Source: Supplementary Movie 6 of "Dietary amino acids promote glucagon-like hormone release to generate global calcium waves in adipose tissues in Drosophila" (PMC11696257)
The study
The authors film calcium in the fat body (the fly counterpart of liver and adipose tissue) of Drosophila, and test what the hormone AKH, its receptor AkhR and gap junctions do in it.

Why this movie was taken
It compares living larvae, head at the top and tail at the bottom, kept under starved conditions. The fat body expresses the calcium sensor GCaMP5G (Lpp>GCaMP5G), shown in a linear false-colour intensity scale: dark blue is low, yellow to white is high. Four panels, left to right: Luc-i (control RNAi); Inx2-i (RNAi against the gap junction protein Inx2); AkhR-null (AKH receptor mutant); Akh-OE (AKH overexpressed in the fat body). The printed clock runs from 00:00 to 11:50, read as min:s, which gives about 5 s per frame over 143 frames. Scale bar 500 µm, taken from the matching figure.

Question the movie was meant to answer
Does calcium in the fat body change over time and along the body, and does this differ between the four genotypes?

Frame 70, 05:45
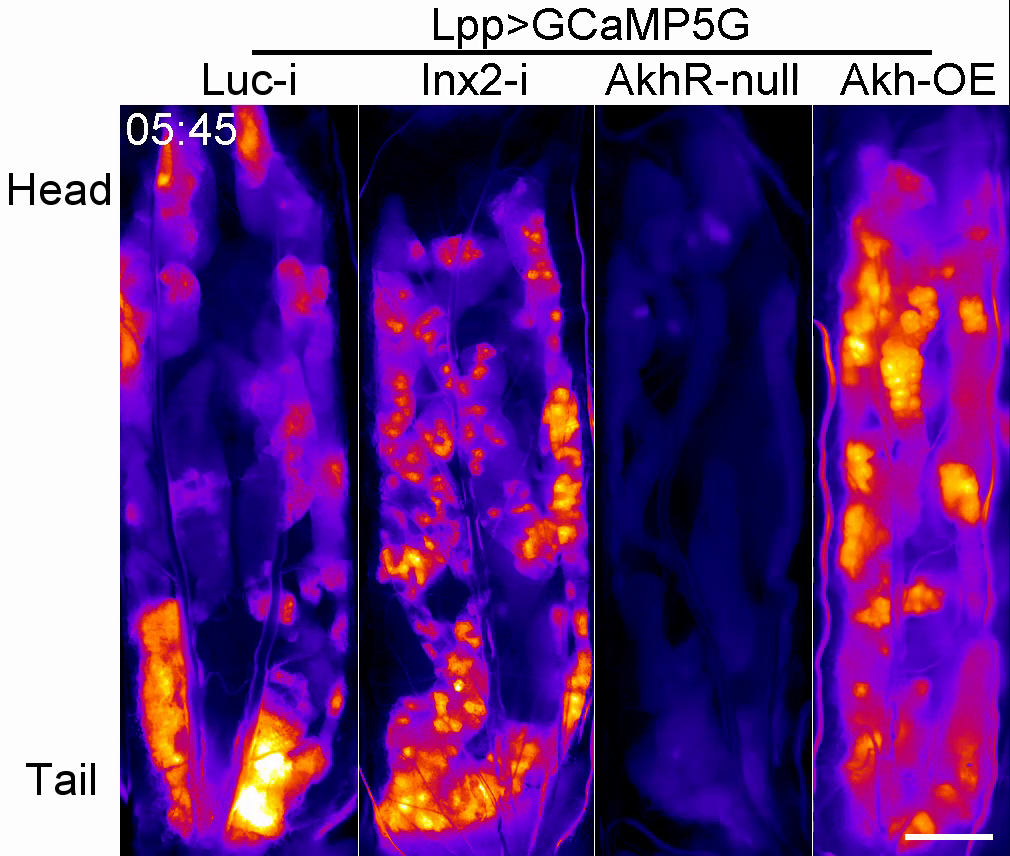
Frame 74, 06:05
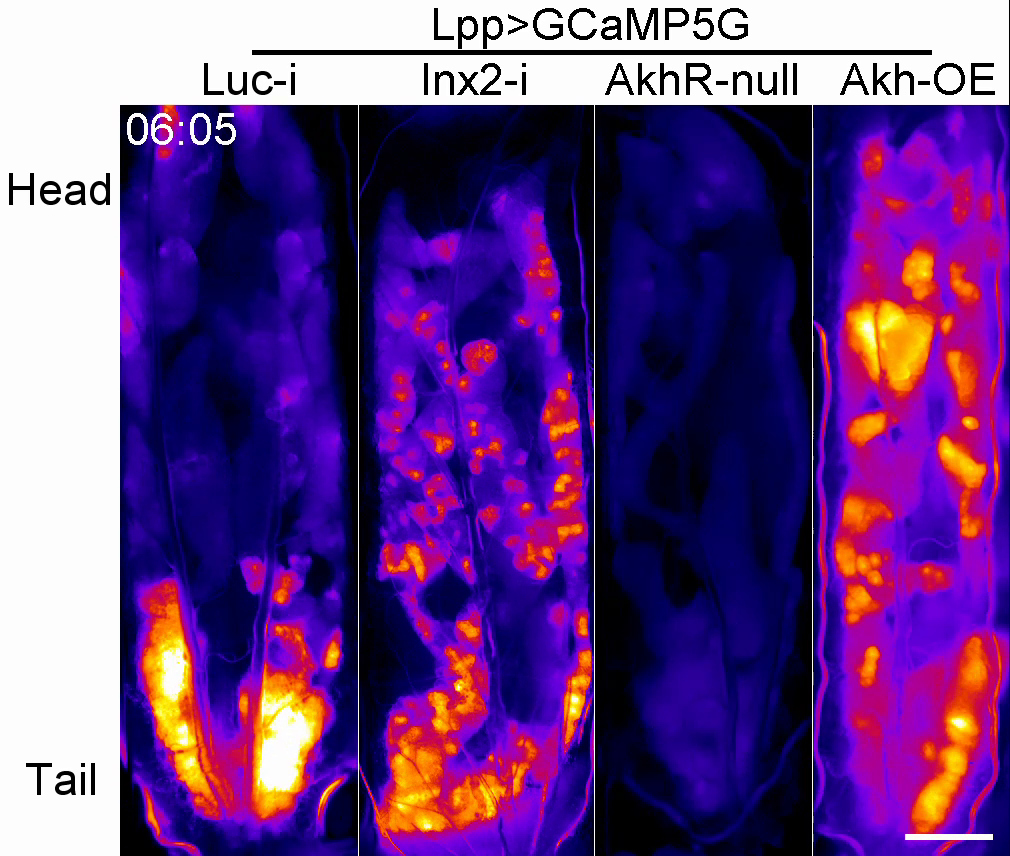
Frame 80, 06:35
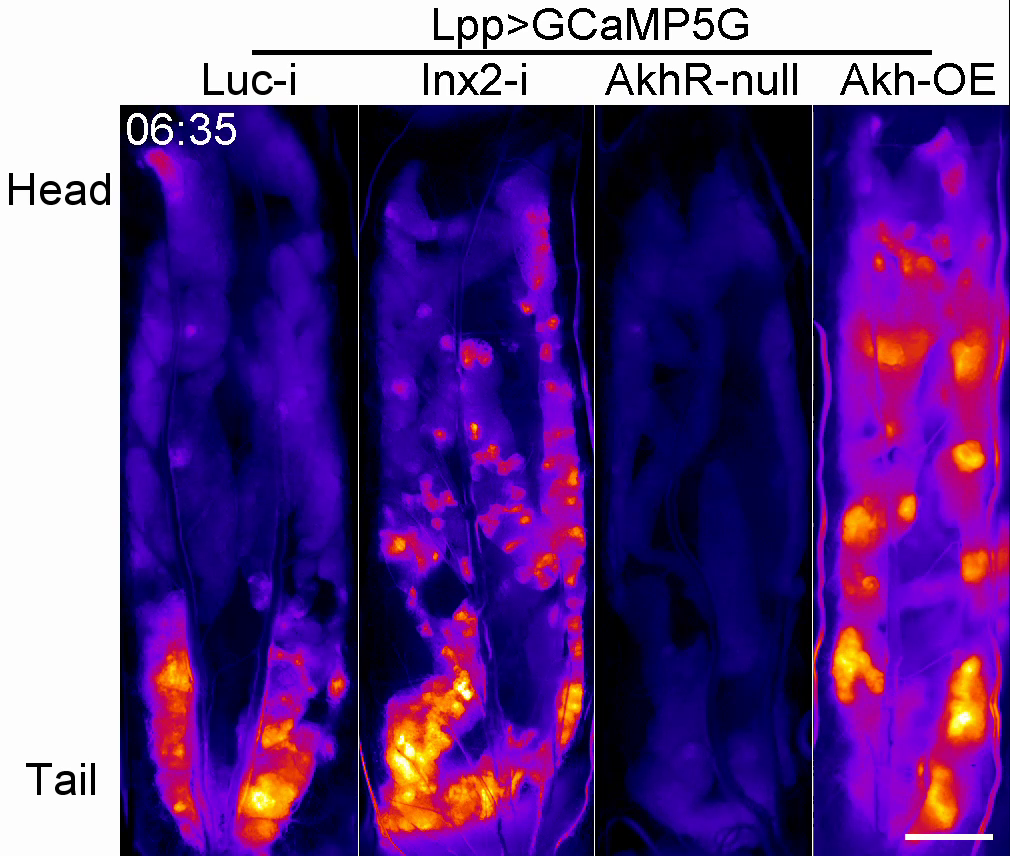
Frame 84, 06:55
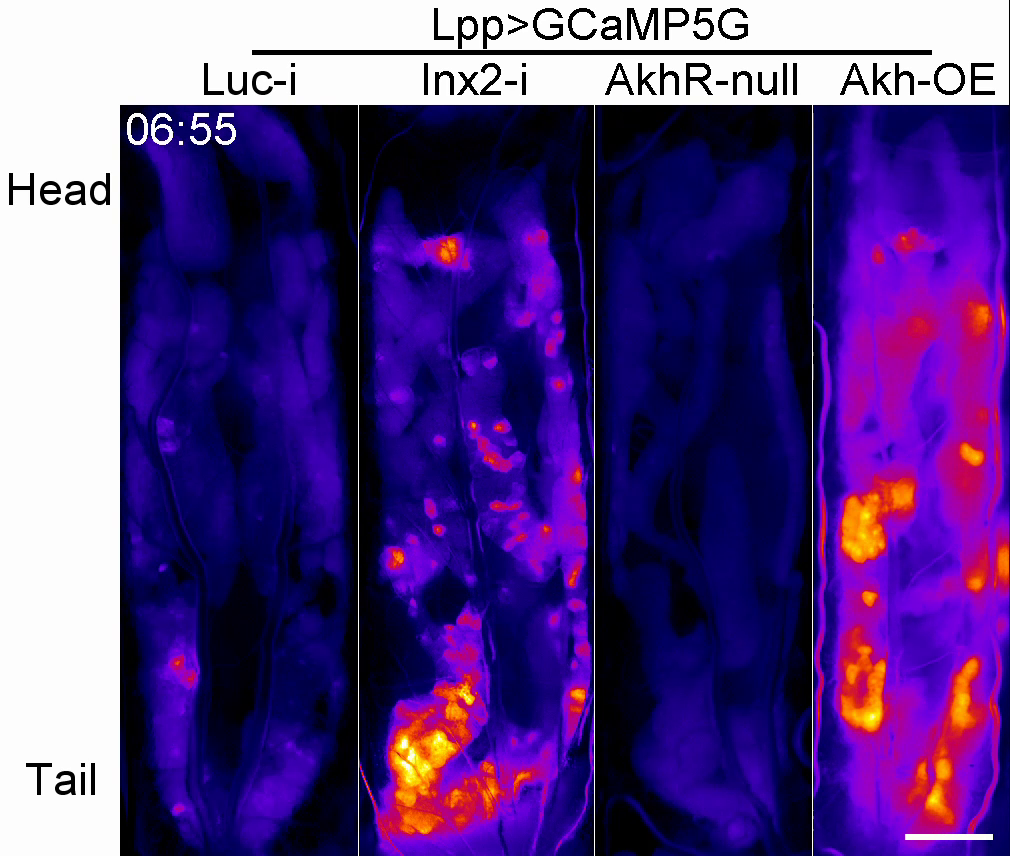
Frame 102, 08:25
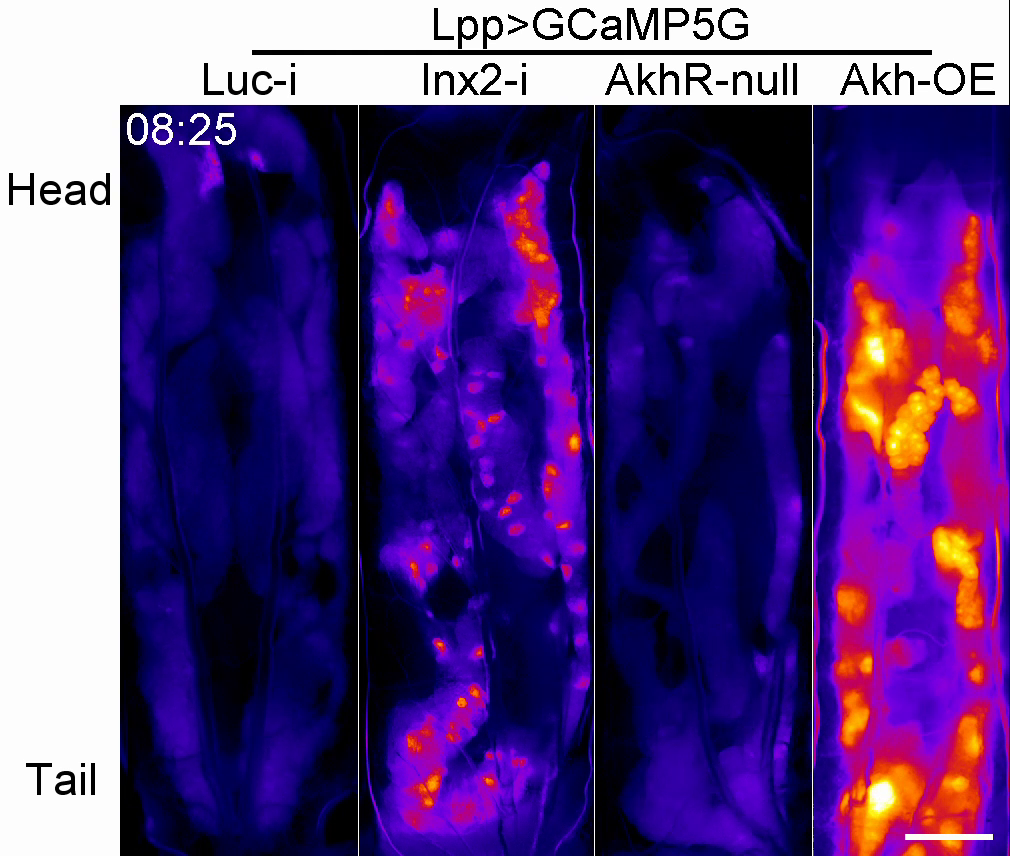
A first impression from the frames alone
Receptor-null tissue may make faint episodes that start anteriorly and reach the tail later. Seen: weak lobe-fixed spots recur in a similar order. An anterior spot at about 05:40-05:45 is followed by tail spots near 06:25-06:35. An anterior cluster at 07:35-07:55 is followed by flank and tail strips at 08:00-08:15. An anterior spot at about 10:20 is followed by faint tail-flank spots at 10:35 and a tail-lobe edge at 10:55-11:05. The notes call these isolated or brief events and do not remark on the shared order. Inference: a second head-derived or hemolymph-borne cue, or a head-to-tail mechanical event, could act without AkhR. That would separate the directional cue from AKH reception.

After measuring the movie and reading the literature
Hormone-receptor mutant fat still flickers; direction undecided
In one starved fly larva lacking the AKH receptor, fat tissue described as silent still shows small real brightness flashes in three bouts, but whether they run from head to tail is undecided.

Limits first: the decisive tests (a calcium-insensitive reference, many larvae, paralysed mutants, ablation of peptide cells) cannot be run on these files. The order test could be run and came out mixed.

Control larval fat lights up in broad head-to-tail waves. The paper says mutants lacking the AKH receptor lose both global and local waves. The first reader suspected faint, front-first episodes.

What is seen: in one mutant larva, all three strong bouts (f58-78, f91-109, f124-137) contain compact flashes several times brighter than quiet tissue, but filling at most 0.7% of the panel above that level. Tail spots fade over several frames while the tissue hardly moves and neighbours stay dim, so folding alone is a poor explanation. One central-lobe site fires strongly twice. Movie 4, with five to seven free mutant larvae in view, has two clear spot episodes. Isolated mutant tissue is nearly flat; a small adult signal at f69-85 was not resolved.

What is undecided: direction. Two of three bouts lean head-to-tail. Pooled permutation gives p about 0.01 at two thresholds and 0.066 at a third; merging neighbouring bins of one event gives 0.03 to 0.14. This goes against my earlier verdict that there is no order. Against direction, the largest bout begins at the posterior flank and the anterior together, spreads both ways, and reaches the front of the right strip last. In the second bout a mid-body cell precedes the anterior spots quoted by the reader. The measure recovers three of four control waves, so it can miss one.

What is untested: cause. Flashes occupy 38 of 86 moving frames and 3 of 57 quiet ones, with motion leading slightly (rho 0.50, p=0.024). Yet strong movement at f10-22 had no frame above threshold. Strain, another peptide, injured cells and a blood-borne cue all remain open. The paper's paralysis experiment concerns control waves.

The nearest known result is the source itself. Its Fig. 3D kymograph carries faint marks, and Fig. 6D shows mutant peaks of about 0.5 dF/F0 on sucrose but a flat starved average. The passages I read do not explain either. What is left as new is small: fixed-site flashes in starved mutant tissue, clustered in restless periods. This qualifies "completely abrogated" for one immobilised larva and a few free ones; it does not establish a second directional hormone. Paralysed mutants with the mRuby3 reference would decide it.

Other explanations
1) Second head-derived or blood-borne cue. For: 2 of 3 bouts lean head-to-tail, pooled p 0.009-0.14 depending on threshold and merging. Against: largest bout begins at both ends and runs partly forward; bins share events, so the small p values are optimistic; only three bouts. About 18%.
2) Mechanical strain. For: motion leads, rho 0.50. Against: f10-22 movement without spots. TTX larvae keep control waves, but AkhR-null was not tested there. About 35%.
3) Other activity-linked peptide or amine, not directional. For: small Mip and CCHamide bars in Fig. 2A, corazonin receptor in fat body. Against: text says only AKH gave significant waves. About 17%.
4) Injured or spontaneous cells. For: recurring hot spots; damaged cells with high calcium are described. Against: those are described as sustained. About 20%.
5) Motion, focus or fold artefact. For: association with motion; poor template match (0.2-0.3) for the left flank at f94-98. Against: fading in near-still frames. About 10%.

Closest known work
Nearest, opened: PMC11696257 (source). Same movie and genotype; text reports no waves, figures plot faint Fig. 3D marks and unexplained AkhR-null peaks on sucrose in Fig. 6D. Left as new: cell-level, fixed-site flashes in starved AkhR-null tissue, their timing with movement, and the mixed order. PMC11213180 (preprint, opened): same claim of complete abrogation, elsewhere "significant reduction". PMC5133436 (opened): corazonin receptor in fat body; no calcium waves in passages read. PMC4980486 (abstract only): mechanically induced calcium waves in wing discs; different tissue. PMC7351206 and PMC5572263 (search openings only): octopamine and tyramine in exercise and fat.

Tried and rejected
My first verdict, that order is absent, was too strong: permutation gave pooled p near 0.01 at two thresholds, so it is now undecided. Brightened views cut the panel at the wrong column and were replaced by inverted intensity. Spot linking broke during wriggling; fixed-lobe tracking replaced it. A 33-frame rhythm (anterior f58, f91, f124) is untestable with three bouts. Matching bouts to the Fig. 3D kymograph failed. Synchrony between panels is meaningless because the animals differ.

